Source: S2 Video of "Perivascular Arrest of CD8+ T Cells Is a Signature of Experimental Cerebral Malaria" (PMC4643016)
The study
The authors image the brain surface of living, anaesthetised mice infected with Plasmodium berghei strains that do or do not cause experimental cerebral malaria, and ask how parasites, T cells and other cells behave in and around the blood vessels.

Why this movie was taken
It is part of the description of parasitized red blood cells (pRBCs) in the meninges. A DsRed transgenic mouse was infected with P. berghei ANKA expressing GFP and imaged through the thinned skull; the text links the movie to mice with advanced symptoms, but the exact day of infection is not given. Green: GFP in pRBCs. Orange: DsRed, used to show the endothelium (the transgene has a chicken β-actin promoter, so other cells may also be labelled). Red: Evans blue, injected to show circulating blood. Single panel; the white circle was added by the authors to mark a place of interest. The printed clock runs from 0 to about 16 min 10 s over 20 frames, about 51 s apart if evenly spaced. Scale bar 20 µm.

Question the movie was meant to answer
Where are pRBCs relative to the vessel wall, and how do they behave over time?

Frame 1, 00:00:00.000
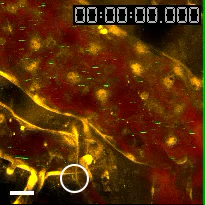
The meningeal vessels here are thin-walled tubes of endothelium that carry blood over the brain surface and normally keep red cells and most plasma protein inside. DsRed marks the vessel walls as continuous lines. Evans blue, which binds plasma albumin, fills a vessel roughly 75–80 µm wide, probably a venule, and more dimly a smaller one beside it. It also shows in the lower part of a narrow branch next to the smaller vessel. *P. berghei* ANKA grows inside red cells, so each GFP signal is a parasite within its host cell. The experiment asks whether pRBCs only travel with the blood, or also stop at the wall or reach the tissue outside it.

At this moment blood is flowing and carries many parasites. Most GFP signals in the two large lumens are short dashes along the scan line, as expected when a pRBC crosses the laser within a few lines. The circled GFP body is different: small, compact and undashed, beside the thin DsRed-positive wall of the branch, so it is slow or stationary. One frame cannot show whether it lies inside, against or outside that wall.

The rounded DsRed-positive bodies, roughly 8–10 µm across, over the large vessel could be endothelial cell bodies seen face-on or adherent leukocytes; whether they stay put will help decide. Evans blue haze near the lower vessels could be leaked plasma or out-of-focus vessels.

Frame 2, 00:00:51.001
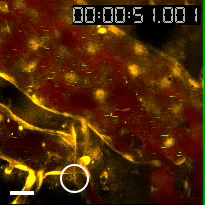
The large venule stays open and perfused: its short GFP dashes all lie in new places, so these pRBCs are being carried through rather than held. The smaller vessel shows almost none now, but with so few parasites per scan that could be chance and does not show slowed flow.

The circled parasite behaves differently. Its GFP is fainter, yet a weak signal keeps its place beside the thin wall once the small shift of the whole tissue is allowed for. It is probably arrested and slightly out of focus, though which side of the endothelium it occupies is still open.

Most rounded DsRed-positive bodies also hold position, which rules out steady rolling but fits endothelial cell bodies or firmly attached leukocytes. One over the venule has faded and another has appeared at its lower margin, so some may be mobile leukocytes; a focus change could look the same.

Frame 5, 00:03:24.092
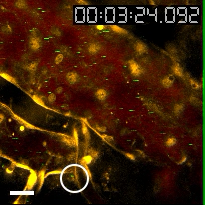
The circled parasite is arrested. Its GFP has kept the same place beside the thin DsRed-positive wall since the start and is clear again now, so the earlier fading was probably a focus change. In this plane its centre lies about 3.5 µm beyond the wall of the narrow branch, on the side away from its lumen, which favours a place outside that vessel. A pRBC stuck in a capillary just above or below focus is not excluded.

It is not the only arrested parasite. A second, uncircled GFP speck has also held its place in every scan so far, about 7 µm beyond the outer wall of the smaller vessel and close to a rounded DsRed-positive structure there. It too could be in the tissue or in an unseen capillary.

Both larger vessels remain perfused. Fresh GFP dashes keep appearing in the smaller one, so its near-empty scan earlier was chance, not stopped flow.

The DsRed-positive bodies now look like two populations. Most are diffuse and hold position, as expected of endothelial cells seen face-on. Others, smaller, sharper and oval, have appeared over the venule within these minutes, and some have moved or gone between scans. These are probably leukocytes that attach and crawl along the endothelium, although the scans are too far apart to track each one securely.

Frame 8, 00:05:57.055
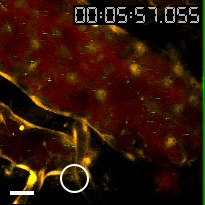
The narrow branch beside the circled parasite is carrying blood: single GFP dashes, each a pRBC in transit, appear between its walls in the last two scans. The circled parasite was still compact just outside that wall at about 4:15, so it is not plugging this lumen, which strengthens the case for a place outside the branch. Its GFP then weakens and is hard to find now. The DsRed-positive bodies dim too, so focus drift is likelier than departure or death. The uncircled speck beyond the smaller vessel keeps its place.

A third GFP body has stopped close to that speck. It arrived between 3:24 and 4:15 and is bright and compact rather than dashed, against a rounded DsRed-positive structure. That structure is joined to the smaller vessel's outer wall by a short stalk, so it may be a small side branch turning out of the plane, with the pRBC held inside it. A perivascular cell touching a parasite outside the vessel is the alternative; uptake is not shown.

The sharp oval cells over the venule were gone by 4:15 while diffuse bodies stayed bright, which supports mobile leukocytes that detached or crawled away.

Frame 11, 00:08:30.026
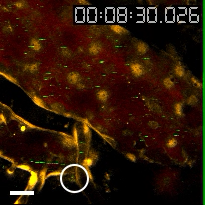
The circled parasite has neither left nor died: weak, compact GFP holds the same place just outside the narrow branch through every scan since 5:57. The branch meanwhile keeps delivering pRBCs, seen as new GFP dashes between its walls, two of them now. A position unchanged for over eight minutes beside a flowing lumen fits a pRBC outside that vessel, though one stuck in an unseen capillary is still possible. The uncircled speck beyond the smaller vessel is equally steady.

The third GFP body did not last. It was gone by 6:48 after a stop of roughly two to three minutes, while the stalked DsRed-positive structure beside it stayed in place. That fits brief adhesion of a pRBC inside a small side branch better than uptake by a phagocyte, although it may only have slipped out of the plane.

Both larger vessels still carry blood. The row of dashes along the smaller vessel's lower wall is probably one pRBC moving along the scan direction, or several in file. Several diffuse DsRed-positive bodies have brightened, probably as focus returned. Faint ovals over the venule instead lie in a different place in each scan since 6:48, which again fits mobile leukocytes.

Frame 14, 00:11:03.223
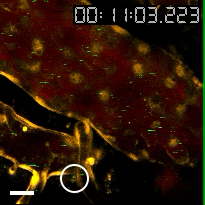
The branch now gives its clearest comparison of parasites on the two sides of one wall. A pRBC in transit crosses its lumen as a GFP dash at 11:03, level with the circled parasite, which stays on the other side of the DsRed-positive wall. The circled GFP brightened and was compact at 9:20 and 10:11, confirming that the parasite persists after its dim phase. It now shows a main spot with fainter specks about 3 µm from it. A faint speck lay in the same place at 8:30, and the whole group spans only about 6 µm, roughly one red cell. It could therefore be an irregular parasite, or two parasites in one cell, and is not evidence of breakup or release.

Evans blue is not detectable in the tissue around the circled parasite, so if it lies outside it does so without gross local plasma leakage.

Small, sharp DsRed-positive ovals over the venule appear or brighten for about one scan while many diffuse bodies do not, as expected of mobile leukocytes. pRBCs still stream through both large vessels.

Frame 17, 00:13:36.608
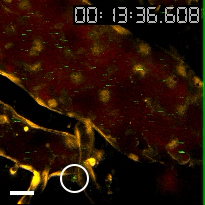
The circled parasite is still held just outside the narrow branch while blood passes on the other side of the wall. Its GFP keeps the same place in every scan, and pRBCs cross the branch lumen as fresh dashes, two at 12:45. The main spot and the fainter speck about 3 µm away were both present at 12:45 and now merge into one loose cluster. This GFP stands out more clearly than in any earlier scan even though DsRed in the nearby wall has dimmed, so the body is real, probably better focused now, and shows no sign of release or clearance. The uncircled speck beyond the smaller vessel also persists.

A round DsRed-positive cell, roughly 8 µm across, appears inside the venule near its lower wall at 12:45. By 13:36 it has shifted about 3 µm along and toward that wall. This displacement exceeds that of neighbouring structures, so it is probably a leukocyte crawling on the endothelium, although two scans cannot prove it is the same cell. Both larger vessels still carry pRBCs.

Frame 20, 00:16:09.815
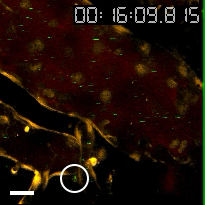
The circled parasite ends the movie where it began, about 16 minutes earlier, just beyond the wall of a narrow branch that still delivers fresh pRBCs; one crosses its lumen at 16:09. Its GFP had a main spot with a faint second speck at 14:28, was a single compact spot at 15:18, and now looks drawn out over about 6 µm again. That reversal, within roughly one red cell's length, argues against breakup, release or clearance and fits an irregular or tilted parasite, or two close together. Plugging of this branch is excluded, and a perivascular position is the best reading. An unseen capillary above or below remains possible, and GFP cannot show whether the red cell is intact. The uncircled speck beyond the smaller vessel has also stayed put to the end.

The suspected crawling leukocyte lengthened along the venule wall to roughly 12 µm at 14:28, unless two cells lay side by side. An oval of similar size then lies about 6 µm away at 15:18 and another 6 µm on at 16:09, which is best read as the same cell crawling for over three minutes, at about 5 µm/min. CD8 T cells crawl on brain venules at about 3 ± 2 µm/min in this disease (PMC4256476). Other sharp ovals come and go over the venule; a new one now lies beside a long-standing diffuse body near its lower margin. Leukocytes thus move between scans while the arrested parasites do not.

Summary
These meningeal vessels keep blood moving past a thin endothelium while at least two parasites stay arrested beside it. Throughout the movie, fresh GFP dashes, each probably a pRBC carried across the scan, appear in the large venule and smaller vessel, so both stay perfused. The circled parasite instead remains about 4 µm beyond the narrow branch's DsRed-positive wall from 00:00 to 16:09, shifting by a few micrometres together with that wall. It is faint at 0:51–2:32 and 5:06–8:30, stands out clearly from 9:20, and alternates between one spot and a short column within about 6 µm, with no convincing release or clearance. Meanwhile, pRBCs cross the branch lumen, clearly at 8:30, 11:03, 12:45 and 16:09. An uncircled GFP speck, about 7 µm beyond the smaller vessel's outer wall, also holds its place in every scan. A third GFP body stops nearby from about 4:15 and is gone by 6:48. Many diffuse DsRed-positive bodies hold position, probably as endothelial cells; smaller, sharper ovals come and go, probably as leukocytes on the venule wall. Evans blue fades in the lumens too, so permeability cannot be judged from its decline.

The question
Partly answered. Most pRBCs are inside vessels and moving: their GFP dashes lie at new places in each scan. One pRBC, or a parasite remnant, is arrested for about 16 minutes just beyond the branch wall, on the side away from its lumen; the uncircled speck is a second case, beyond the smaller vessel. The 3:24, 11:03 and 16:09 frames show the circled one best, and 11:03 puts a passing pRBC and the arrested parasite on opposite sides of one wall. A perivascular position is the best reading. A single plane cannot exclude an unseen capillary above or below, and nothing shows how either parasite got there or whether its red cell is intact.

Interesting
1. Small DsRed-positive ovals over the venule change between scans (3:24, 9:20), and one probably crawled from 12:45 to 16:09 at about 5 µm/min, somewhat faster than the mean of about 3 µm/min reported for CD8 T cells on brain venules in this disease (PMC4256476). Leukocytes may be patrolling the endothelium. Moderately confident; faster z-stacks with labelled monocytes and T cells, with and without ICAM-1 blockade, would test this.

2. A patch roughly 8–10 µm across, dark to both Evans blue and DsRed, persists at the venule's lower margin from 00:00 to 16:09. It could be adherent unlabelled cells or a small platelet clump, or simply tissue where the vessel edge leaves the plane. Low confidence; platelet and fibrin labels with z-stacks would distinguish these.

3. The third GFP body paused for roughly two to three minutes at a DsRed-positive structure joined by a stalk to the smaller vessel's wall. It may have adhered briefly inside a small side branch, touched a perivascular cell, or left the plane. Low confidence; z-stacks with a lumen dye and a macrophage reporter would separate a branch from a cell.

